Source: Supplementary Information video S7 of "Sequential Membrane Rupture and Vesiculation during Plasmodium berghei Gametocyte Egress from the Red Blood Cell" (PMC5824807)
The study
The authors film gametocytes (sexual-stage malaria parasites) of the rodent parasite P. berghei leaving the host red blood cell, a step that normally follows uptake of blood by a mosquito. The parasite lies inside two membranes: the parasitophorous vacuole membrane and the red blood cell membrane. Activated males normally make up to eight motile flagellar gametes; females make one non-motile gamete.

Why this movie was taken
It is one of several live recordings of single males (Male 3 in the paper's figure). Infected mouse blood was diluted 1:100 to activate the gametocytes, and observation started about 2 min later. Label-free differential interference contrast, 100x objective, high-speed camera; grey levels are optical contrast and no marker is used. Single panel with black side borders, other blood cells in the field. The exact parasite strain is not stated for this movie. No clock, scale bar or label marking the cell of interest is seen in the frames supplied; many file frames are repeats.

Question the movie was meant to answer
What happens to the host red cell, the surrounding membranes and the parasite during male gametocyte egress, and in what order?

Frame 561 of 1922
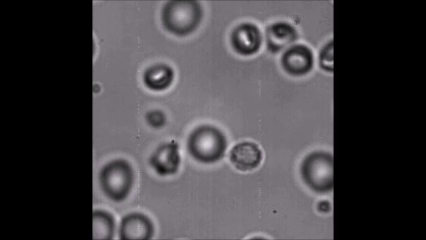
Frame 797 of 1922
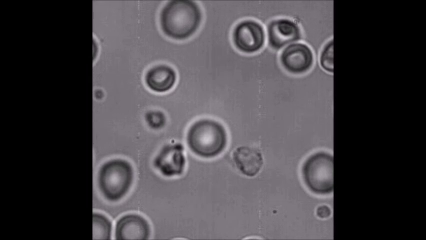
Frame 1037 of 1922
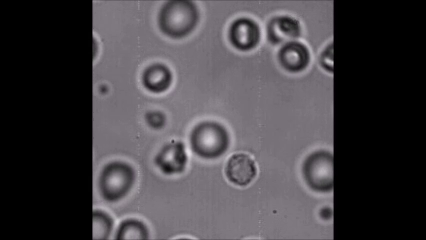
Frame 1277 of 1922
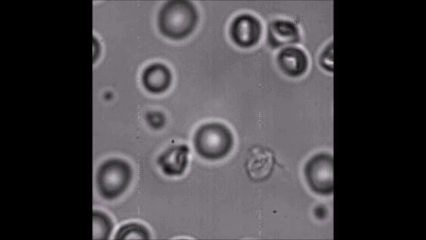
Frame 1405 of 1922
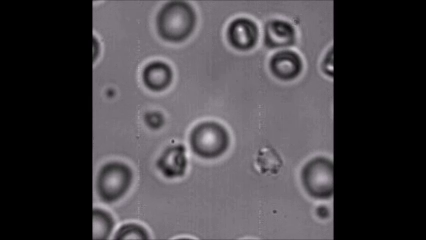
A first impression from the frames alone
A flagellum beats outside while the cell is still whole and mostly dark-edged. Seen: a fine process faces the large red cell by 714-823 and keeps changing length and angle. The body is still compact, with a firm edge at 988-1043 and 1153, and is clearly pale only at 1207. Known (cited in my notes): beating and red cell membrane rupture are reported as nearly simultaneous. Inference: the first gamete may leave through a small opening that the host survives for a while, with wider opening later. If so, exit of the first axoneme and loss of host contents are separable steps. Caution: the dark edge depends on focus, the cell was pale from the start, and no pore is resolved.

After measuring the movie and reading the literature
Malaria flagellum beats outside a still-compact cell
In this one film a single beating tail pokes out of a malaria-infected red cell for about 17 seconds before the still-compact body turns pale, and the paper already pictures this moment as one tail leaving through one hole.

What cannot be tested comes first. The movie has no membrane dye, haemoglobin readout or fixed focus, so it cannot show a pore or say when the host cell lost its contents.

What is seen is sound, in one cell. As the gametocyte parts from a neighbouring red cell, a fine process appears, hinted at from frame 669 and clear by 705. It flips direction and changes length until about 920. A dark-ridge test found it in 72-76% of frames, falling to 7% when it was lost to view. The same test still scored 46% later with no visible process on that side, so the red-cell halo contributes and the images carry the weight. Longer, plainly flagellar processes emerge at upper right from 1045 and below by 1165. The body stays compact and outlined to about 1189 and is disordered and paler from 1197-1205, about 17 s after the first process.

The dark edge is a weak witness. It brightens at 660-690 and 933-965 with refocusing. Against two bystander cells, all 26 frames of 1197-1300 are paler than focus-matched earlier frames, but only 2-6 distinct frames supply each set of matches. Fourteen of the first 30 frames are just as pale. At matched proxy the body was darker, not equal, while the process was out, so bystanders do not fully report this cell's focus.

The best reading, about 65%, is that the first gamete left through a local opening before the rest of the host membrane broke. The main rival, about 25%, is a residual gametocyte whose host membrane had already opened. Of five male movies viewed, two show a flagellum outside a still-outlined cell: this one, and Male 1 for under a second. Males 2 and 4 extrude vesicles first, and S9 opens without beating flagella. The order is therefore not general.

The paper already reports the core. Fig. 2i is this cell at 28.60 s, matching frame 857, captioned as a single flagellum exiting through a single pore. Fig. S1a plots pore-to-vesiculation delays in three males, two near zero and one about 125 s. The authors infer that host cytoplasm is largely gone before the pore; their electron micrographs show an emptied host (8b) and one that still looks dense (8a). In P. falciparum, pore and egress are described before exflagellation.

What remains is one approximate duration in one cell. Retained host contents around a beating flagellum is untested.

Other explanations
1. Host membrane already open or shed, outline is the residual gametocyte: about 25%. For: pale in 14 of 30 opening frames, edge varies with focus, no marker. Against: contour change near 1197-1205.
2. Early process is a vesicle string or membrane tether: about 10% for 669-700, about 3% for 705-920. For: appears as the cells part. Against: reverses direction and length while centre distance stays near 45 px.
3. Flagellum sheathed in stretched red cell membrane, no pore: about 10%; cannot be excluded.
4. Paling at 1197 is partly defocus or rolling: about 40% as a contributor; bystander matching is imperfect and its matches few.
5. Compression or display artefact: under 2%; coherent over many frames.
(1 and 3 compete with the best explanation; 2, 4 and 5 concern parts of it, so these do not sum to 100.)

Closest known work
Nearest: PMC5824807 (opened, source): same cell, same moment, same reading. Left as new: only an approximate 17 s duration in one cell. PMC8853644 (opened, passages): P. falciparum males with membrane, tubulin and DNA dyes; pore formation and egress described before exflagellation, a different order and species. PMC6766862 (opened, passages): P. berghei SUB1 in male egress; no single-cell timing in the passages read. PMC7349110 and PMC4194377 (search openings only): egress protein; surface stain for P. falciparum egress.

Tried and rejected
First tracker drifted onto the red cell, replaced by hand keypoints with local refinement. Contrast after frame 1680 dropped, tracker unreliable. Temporal-residual sector score could not separate process from red-cell edge. Single-bystander focus matching gave inconsistent levels before vs during the process; a two-bystander match was added and relied on few frames. Beat frequency not estimated, every fourth frame kept. Earlier wording 'dark-edged for 17 s' withdrawn in favour of 'compact and outlined'. Five literature searches.

